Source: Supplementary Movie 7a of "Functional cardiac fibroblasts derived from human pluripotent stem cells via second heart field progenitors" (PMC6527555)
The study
The authors differentiate human pluripotent stem cells into cardiac fibroblasts (hPSC-CFs) and compare them with primary adult heart fibroblasts and dermal fibroblasts, including when each is grown with stem-cell-derived cardiomyocytes (hPSC-CMs).

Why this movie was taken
It is one of a set of optical mapping recordings of cardiomyocyte monolayers, alone or mixed with different fibroblasts. This one is 90% hPSC-CMs and 10% hPSC-CFs, both from the H9-cTnT-GFP human embryonic stem cell line, plated as a drop on Matrigel-coated silicone sheeting and kept at 37 °C. The dye FluoVolt reports membrane voltage; the single panel is greyscale. The methods give an 80 x 80 pixel CCD camera, 200 frames per second and 10 s recordings, but the file has 501 frames, about half of them distinct, so its playback timing is unsure. No clock or scale bar is described.

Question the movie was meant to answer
What electrical activity does this mixed monolayer show, how often does it occur, and how does it travel across the cells?

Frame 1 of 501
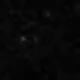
Human stem-cell-derived cardiomyocytes make up nine in ten cells of this sheet, and cardiac fibroblasts from the same line make up the rest. Known biology suggests how it should work. Immature cardiomyocytes often fire spontaneously because their weak inward-rectifier current lets inward pacemaker current and calcium cycling drift the membrane to threshold. Sodium channels then drive the upstroke, L-type calcium current holds the plateau, and potassium currents repolarise the cell. Connexin gap junctions pass depolarising current to neighbours, so one early-firing site can recruit the whole sheet. Fibroblasts do not fire, but they can separate myocytes, load them electrically if coupled, or alter them through secreted factors and matrix. The recording asks whether excitation still starts regularly and spreads smoothly with these fibroblasts present.

FluoVolt brightens on depolarisation, so the nearly dark field suggests that most of the sheet is polarised, probably between beats, with no coherent wavefront visible. A few isolated spots stand out near the middle and in the upper part of the sheet, but one frame cannot show whether they are active cells, a pacemaker site, or dense cells, dye or reporter GFP that the processing left behind. The patchiness in the brightened view is mostly compression, so it cannot identify the fibroblasts.

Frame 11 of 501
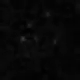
The sheet stays largely polarised, and no wave of excitation has yet crossed it. The change is confined to two small sites: the faint streak above the central pair of spots has condensed into a brighter spot, and a new spot has appeared on the far side of that pair and strengthened.

These could be small groups of cardiomyocytes starting to depolarise ahead of their neighbours, as expected near a pacemaker site. However, the tissue between and around them has not brightened, so the frames show no spread through gap junctions. The band beside the upper spot darkened as that spot brightened. Such pairing also arises when cells shift slightly during contraction or relaxation and carry uneven dye with them, so voltage is not the only explanation.

The three original spots hardly changed, making fixed dye or GFP signal more likely there than action potentials. If the new sites are an onset, a broader brightening should follow.

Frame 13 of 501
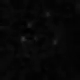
The sheet remains largely polarised, and still no excitation front has left any of the bright sites. The newer site on the far side of the central pair is slightly broader and perhaps a little brighter, while the upper one holds steady. The cells between them stay dark, so the broader depolarisation expected of a spreading onset has not appeared.

This weakens the pacemaker reading slightly without excluding it. A cardiomyocyte upstroke takes only milliseconds, and well-coupled neighbours would normally follow soon after, but the uncertain playback timing means this interval may be too short to judge. Slow pacemaker depolarisation held back by the surrounding resting cells could look like this, as could residual movement of unevenly dyed cells. The dark band beside the upper site persists alongside it, which leaves movement a plausible explanation. No beat can be counted yet, and nothing here shows what the fibroblasts contribute.

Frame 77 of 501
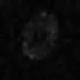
The cardiomyocytes have fired one coordinated action potential and are now almost fully repolarised. Depolarisation began in an interior patch and spread outward until the whole oval island was excited, reaching the flank with the late-brightening far-side spot among the last. Gap junctions probably carried this spread, with sodium and calcium currents renewing it from cell to cell. The signal then stayed high and declined slowly, as expected when L-type calcium current balances growing potassium current, before falling faster. The interior recovered first, leaving the faint rim now visible, so repolarisation broadly follows activation order.

The surrounding field never responded, so it is probably bare substrate beyond the plated drop, not resting tissue as I assumed. Most early spots lay near the island's edge, away from the origin, which weakens their pacemaker reading. The fibroblasts caused no complete block at this resolution, but subtler slowing cannot be judged without a control. Beat rate needs a second beat.

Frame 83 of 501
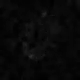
The cardiomyocytes are finishing repolarisation and the island is returning to its diastolic potential, with no second beat starting. The faint rim left by the action potential fades gradually. One long flank dims almost to background first, while the lower end and the adjoining part of the opposite flank hold a weak signal longest, so recovery around the edge is uneven. Underneath, L-type calcium channels have probably closed while hERG-type potassium current completes the voltage fall, and sodium channels are recovering so the cells can fire again.

The last compact spots, including the upper one, need not be cells that are still depolarised. Contraction outlasts the voltage signal, and relaxing cells can carry uneven dye across the pixels. The narrow interior patch darker than its surroundings fits such movement, although a small after-hyperpolarisation is possible. Fibroblast coupling could also slow local recovery, but nothing here locates those cells. The beat interval remains unmeasured.

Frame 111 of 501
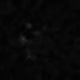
The cardiomyocytes have finished repolarising and the island is in electrical diastole, with no second wavefront. The last of the rim, including the spot at the upper end, faded first. Only afterwards did a few weak, compact signals build up over one half of the island: one on the upper shoulder of the near flank, at the site that also stood out before the first beat, one in the interior, and one lower on the near flank that grew most, while the tissue between them darkened.

The order suggests mechanical relaxation rather than new firing. Calcium reuptake and crossbridge detachment outlast the voltage signal, so a sheet on flexible silicone probably keeps recoiling, and shifting unevenly dyed cells would give such bright and dark pairs. Slow pacemaker depolarisation at the flank remains possible, but the signal built far more gradually than an upstroke and neighbouring cells have not followed. The persistent lower-end spot, now dimmer and drawn out along the flank, also fits movement better than prolonged depolarisation. The beat interval still exceeds the time watched.

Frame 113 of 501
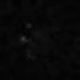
The cardiomyocytes remain in diastole, with no definite second upstroke, but two places may be approaching one. In the interior the compact signal fades, and a much fainter, broad haze appears over and below its site, close to where the first beat began. Diffuse brightening is what early depolarisation should look like in well-coupled cells: gap junctions share the pacemaker current among neighbours, so they drift toward threshold as a patch. On the near flank the compact spot grows by roughly a quarter, and the tissue just inside it lifts slightly from the background.

Neither is decisive. The haze is barely above background and clear only in this last frame, so recoil of unevenly dyed cells, or compression, could explain it equally well. The upper-shoulder spot holds steady, and the flank spot has not yet spread, so slow diastolic depolarisation and movement both remain possible there. Whichever site holds the pacemaker should soon brighten sharply and recruit its neighbours; until then, the beat interval cannot be measured.

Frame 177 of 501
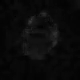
The cardiomyocytes have fired a second coordinated action potential and have almost fully repolarised again, so the island beats repeatedly. It did not start where the first one did. Tissue just inside the near-flank spot brightened first, almost together with a patch farther down the interior, and a band toward the upper lobe followed within a few file frames. These patches merged and spread to the far flank and the lower corner. The interior haze stayed flat while the near-flank arm was already rising, so it was probably not the onset.

The first beat began in the central interior, so the leading site has moved toward the near flank. Cells at several places are probably close to threshold at the same time, and whichever gets there first recruits the rest through gap junctions.

Recovery follows the same order. The strip beside the early near-flank arm stays bright longer, but it also fired about six file frames later than the earliest cells. Action potential duration is nearly uniform, about 34 file frames at half height, so late recovery mainly reflects late activation. The two beats are about 98 file frames apart. No re-entry is visible, and two beats cannot establish regularity.

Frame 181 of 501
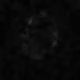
The cardiomyocytes are completing the second repolarisation, and the island is returning toward its diastolic potential without a new wavefront. The faint interior band and the upper arc of the far flank fade to near background, leaving two weak patches lower on that flank and a dim lower end. This fits potassium current finishing the voltage fall, with late-activated cells recovering last. Part of the interior loss comes as one abrupt step, probably a compression refresh, so I would not read local recovery speed from it.

The compact site on the opposite upper shoulder barely dims while the surrounding rim fades. Its cells may have unusually long action potentials, but well-coupled neighbours would tend to even out such a difference, and duration elsewhere in the island is nearly uniform, so unevenly dyed cells displaced by contraction are the likelier cause. Nothing here singles out a fibroblast effect.

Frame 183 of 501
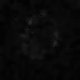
The cardiomyocytes are still in the last part of the second repolarisation, and little has changed. The far-flank patches and the lower end dim slightly, with no new front, as expected while potassium current brings the slowest cells back to diastolic potential. A weak, broad signal remains through the lower interior down to that end. It is probably the tail of the same action potential, since it is not growing as an onset would.

The upper-shoulder site now dims too, so it is not simply a fixed dye or GFP signal, although either late repolarisation or mechanical relaxation could explain the loss. Just inside the near flank, a tiny spot sharpens beside a darkening one. That pairing again suggests unevenly dyed cells shifting as the sheet relaxes, but it is close to the noise. The fibroblasts' contribution remains unresolved.

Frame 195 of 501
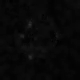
The cardiomyocytes are passing from late repolarisation into diastole, and no third wavefront has started. The far-flank patches steadily shrink to a speckled remnant and the spot at the upper end disappears, as expected when potassium current brings the last-recovering cells to diastolic potential.

Mechanical relaxation probably explains much of what remains. The near-flank spot stays compact while a dark patch opens on its inner side, dark tissue also appears beside the fading far flank, and a faint arc develops just outside the near flank. Unevenly dyed cells recoiling with the sheet could produce these pairs, and a similar bright-and-dark pattern followed the first beat. The upper-shoulder site persists and lengthens, so its earlier dimming was not the steady loss I implied, and prolonged depolarisation there is less likely.

The lower interior signal regroups into a transverse band above a compact spot at the lower end, so my reading of it as purely an action potential tail was too simple.

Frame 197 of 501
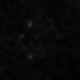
The cardiomyocytes stay in diastole after their second beat, and no third wavefront has begun. The transverse band across the lower interior thins and dims along with the far-flank remnant and the small central spot, so little residual depolarisation can remain. The band's regrouping was therefore not the start of a new onset.

The compact edge sites do not change together: the upper-shoulder one fills out slightly, the near-flank one weakens a little and the lower-end one barely changes. These differences are close to the noise, but they fit unevenly dyed cells settling as the sheet relaxes better than a pacemaker current shared through gap junctions.

Underneath, sodium and calcium channels are probably regaining availability while slow inward current begins to build. If the interval of about 100 file frames repeats, the interior should start to brighten within roughly the next 15 to 20 frames, a first test of regularity.

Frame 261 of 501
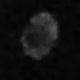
The cardiomyocytes have fired a third coordinated action potential and are now late in repolarisation. It came somewhat earlier than I predicted: the second and third beats are about 92 file frames apart, against 98 for the first pair, so pacing is repetitive but not strictly constant. A weak patch formed just inside the near flank as the flank spot faded, and the strongest early depolarisation then spread from there across the interior. The far flank, upper end and lower end followed, again without re-entry. The first beat began in the central interior and the second at several patches including this flank, so the leading site has now settled just inside the near flank, not at the edge spot itself. A group of cells there may be reaching threshold sooner than the earlier leader.

After the peak the signal declined slowly at first, then the same inner area darkened first and the fall spread through the interior. Potassium current probably overtakes calcium current there first because those cells fired first. The upper lobe and far flank remain most depolarised, while the near flank keeps only a weak rim. The fibroblasts cause no evident block, but their effect on speed or duration needs the control recordings.

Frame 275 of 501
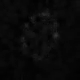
The cardiomyocytes have nearly finished their third repolarisation, and the island is entering diastole without a new wavefront. The steepest fall comes early: the upper lobe and lower end lose their broad signal almost together, while the far flank, among the last areas activated, holds on longest. The decline then slows to a faint rim. Potassium current, now little opposed by calcium current, probably drives the rapid phase, and weak inward-rectifier current typical of immature myocytes could contribute to the slow tail.

Motion could also contribute. The far-flank signal condenses into a compact spot with a dark patch opening on its inner side, and a similar pair forms at the near flank, as expected if unevenly dyed cells shift during relaxation. A weak haze just inside the near flank appears only at the end and is too early for the next beat at the established interval, so I would not call it pacemaker depolarisation. The fibroblasts' effect remains unresolved.

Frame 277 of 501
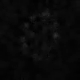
The cardiomyocytes are in the slow tail of their third repolarisation, and little has changed. The weak signal along the upper lobe and upper far flank dims slightly, and the compact far-flank spot weakens a little while staying the strongest. No new front starts, as expected while the last potassium current brings the cells to diastolic potential and sodium channels regain availability.

The haze just inside the near flank does not grow. It shrinks toward its inner end, beside a small dark patch, whereas pacemaker depolarisation shared through gap junctions should broaden and strengthen. It lies near the likely pacemaker region, but the last interval of about 92 file frames would put the next onset some 20 to 25 file frames away. This supports relaxation of unevenly dyed cells over early firing, although the change is close to the noise and a small local difference in late repolarisation remains possible.

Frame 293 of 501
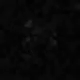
The cardiomyocytes pass from the last of their third repolarisation into diastole, with no fourth wavefront. The upper lobe and lower end fade steadily, and the far-flank spot shrinks, as expected once potassium current has restored diastolic potential and sodium and calcium channels are regaining availability.

The upper-shoulder site does the opposite, broadening as the rim around it fades. It also outlasted the second beat, so the same cells repeatedly behave differently from their neighbours. Coupled cells should not stay depolarised alone through diastole, so unevenly dyed cells settling as the sheet relaxes remain the likelier cause.

The haze just inside the near flank did not vanish after shrinking: it lingers as a small spot, then a broader weak patch replaces it slightly farther inward. Slow pacemaker depolarisation could look like this, but the patch appears in one abrupt, field-wide change in texture, probably a compression refresh, and comes early for the established interval. It would need to keep brightening and spreading to count as an onset.

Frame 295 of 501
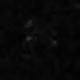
The island is leaving diastole, and a fourth activation is probably starting just inside the near flank. The signal there nearly doubles and rounds up until it is the strongest in the island, and it sits where the third beat began. Rapid, steady growth at an earlier origin is what pacemaker cells crossing threshold should look like, before gap-junction current has recruited many neighbours. The interval since the third onset, close to 90 file frames, also fits.

The resting spot seen in earlier beats lay farther out, at the edge of the flank, and that edge stays dark here, so this is not simply the same spot returning. The interior patch I flagged as a possible onset dims instead of spreading, so it was probably lingering signal or a compression effect.

The far-flank signal also condenses into a smaller, brighter spot beside a dark patch. It stays isolated and lies among late-activated tissue, so unevenly dyed cells settling as the sheet relaxes are the likelier cause there. Spread from the near-flank site would settle the question.

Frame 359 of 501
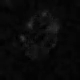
The cardiomyocytes have fired a fourth coordinated action potential and are late in repolarisation. The signal that was brightening just inside the near flank grew straight into the front, so it was the onset. Excitation extended toward the upper lobe and across the lower interior while the far flank and lower end lagged, then filled the island without visible re-entry. The upper far flank filled last. This again places the probable pacemaker region just inside the near flank; the far-flank spot stayed isolated ahead of the front and was not the source.

The third and fourth beats are about 87 file frames apart, after 98 and 92, so the rhythm has quickened, unless playback is uneven. As the origin moved to the flank, the time for most of the island to activate also lengthened, from about 9–11 file frames to about 13, as expected if the front now has farther to travel.

The signal declined slowly after its peak, then fell fastest in the interior while the upper far flank held on. Duration is nearly the same everywhere, about 34 file frames at half height, so the far flank recovers late mainly because it fired late. The fibroblasts still cause no evident block.

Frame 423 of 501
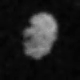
The cardiomyocytes have fired a fifth coordinated action potential and are in its decline, while potassium current gains on calcium current. The near-flank edge signal first seemed to send a weak tail inward, and the tissue just inside it, where the third and fourth beats began, then brightened into a wedge that opened across the interior. Excitation reached the upper lobe and lower end before the upper far flank, without visible re-entry. The fastest early rise lay inside the edge spot, so the pacemaker region has stayed put.

The beat followed the fourth by about 87 file frames, the same as the previous interval, so the quicker rhythm is holding if playback is even.

The near-flank side is already darkest, as expected where cells fired first; its duration at half height matches the rest of the island, so no extra local shortening is needed. The edge spot is different. It was bright through diastole, hardly brightened at the peak, and is now dimmer than at rest while most of the sheet is still depolarised. Voltage alone does not explain that, so unevenly dyed cells carried by contraction probably contribute at the edge. The fibroblasts cause no evident block.

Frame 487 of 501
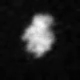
The cardiomyocytes have completed the fifth beat and fired a sixth, which now covers most of the island. The fifth action potential ended first across the near-flank interior and last along the upper far flank, as before, and then came a quiet diastole.

The new upstroke began as a compact signal just inside the near flank, where the previous three beats also started. It grew inward as a patch, with a weaker extension toward the upper lobe. Gap-junction current, renewed by sodium and calcium channels, probably carried it to the upper lobe and lower end, while the upper far flank is still waiting. The resting spot at the near-flank edge was absent beforehand, so that spot is not needed for firing and should be kept apart from the pacemaker region inside it. The isolated upper-shoulder, far-flank and lower-end spots did not start the beat.

The sixth beat follows the fifth by about 86 file frames, so the last three intervals are nearly equal. Repeated initiation inside the near flank, without re-entry or complete block, suggests that this region has taken over from the central interior that led the first beat. Any fibroblast effect needs the controls.

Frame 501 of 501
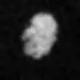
The cardiomyocytes have completed the sixth activation, and the island is entering its decline as the recording ends. The upper far flank, still a dark notch between the excited upper lobe and lower flank, fills from the surrounding cells over about seven to nine file frames, so the front closes in on it rather than continuing around as re-entry. This lag after most of the island had fired suggests locally slow conduction, perhaps from weak coupling, low sodium current or interposed fibroblasts, none of which is visible here.

As those last cells brighten, the near-flank interior already dims, as expected if potassium current gains first where firing began. The dark notch there returns as in the fifth beat and at a similar delay after local firing, so the order of activation can account for it. This time the near-flank edge spot was absent at rest and the edge brightened with the beat, so the bright-at-rest, dark-in-the-beat pattern of the fifth beat is not constant.

Six similar beats, with intervals falling from about 98 to about 86–87 file frames and then holding, show repeated spontaneous activity without complete block. The interval in seconds stays uncertain because the frame spacing of this file is unsure. Comparison with controls must decide what the fibroblasts change.

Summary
Human stem-cell-derived cardiomyocytes, mixed with one-tenth cardiac fibroblasts, form a small island that repeatedly fires as one unit. FluoVolt shows diastole at frames 1–13, then six activations: before frames 77, 177, 261, 359 and 423, and a sixth underway at 487 and island-wide by 501. The first beat starts in the central interior, the second almost together at the near flank and nearby interior, and the last four just inside the near flank. Successive intervals are about 98, 92, 87, 87 and 86 file frames. The signal rises, declines slowly at first and then faster, without a flat plateau, and lasts about 34 file frames at half height. Recovery follows the order of activation because duration is nearly the same everywhere.

From known biology, pacemaker current and calcium cycling probably start each beat, gap junctions and regenerative sodium and calcium currents spread it, and potassium current ends it. None was measured here. Small spots persist or regroup during diastole without spreading (frames 111 and 195), so many probably reflect movement of unevenly dyed cells. The compact signal at frame 295 was different: it became the fourth beat.

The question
The movie answers this partly. It clearly shows repeated, island-wide action potentials: five completed and a sixth still depolarised at the end. The rhythm quickens, then holds. The rate in seconds depends on the file. If 501 frames span 10 s, the interval is about 1.7–2.0 s. If each file frame is one 5 ms camera frame, it is about 0.43–0.49 s. The local upstroke takes about 7 file frames from 20 to 80%, much the same as the 7–8 camera frames in two companion recordings that keep nearly all 2,000 frames. This favours the faster reading without proving it.

Travel is best shown in the onsets leading to frames 359 and 423 and in frames 487–501: near flank first, then interior, upper lobe and lower end, with the upper far flank last, and no visible re-entry or complete block. Most of the island activates within about 9–11 file frames in the first three beats and 13–14 in the last three. No scale or secure clock allows a conduction velocity. The companion recording of cardiomyocytes alone has a clearer plateau and very even beats, but one recording of each, with unsure timing here, cannot show what the fibroblasts change.

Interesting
The leading site moves from the central interior to the near flank over the first three beats while the interval shortens. Faster near-flank cells may be taking over as pacemaker, perhaps helped by warming, dye or light. In rat cardiomyocyte cultures, silicone substrates gave more initiation sites than glass (PMC4452796), and this island is also on silicone. I am confident of the shift, unsure of the cause. Longer timestamped recordings on silicone and glass, with varied light and If block by ivabradine, would help.

The upper far flank activates late, but its action potential is no longer than elsewhere. In the sixth beat it fills over seven to nine file frames after its surroundings. This could mean weak coupling, low sodium current or local fibroblast enrichment. I am fairly sure of the delay, unsure of the cause. Pacing from several sides, then staining for connexin 43 and fibroblast markers, would test it.

The near-flank edge spot is bright at rest before the fifth beat and dimmer while the sheet is still depolarised at frame 423, yet it is absent before the sixth beat and brightens with it. Contraction probably moves unevenly dyed cells at the edge; contraction is known to distort such recordings (PMC10952556). I am moderately confident. The early recovery just inside that edge needs no such explanation, because those cells simply fire first. Repeating with blebbistatin should remove the edge inversion and keep the recovery order.

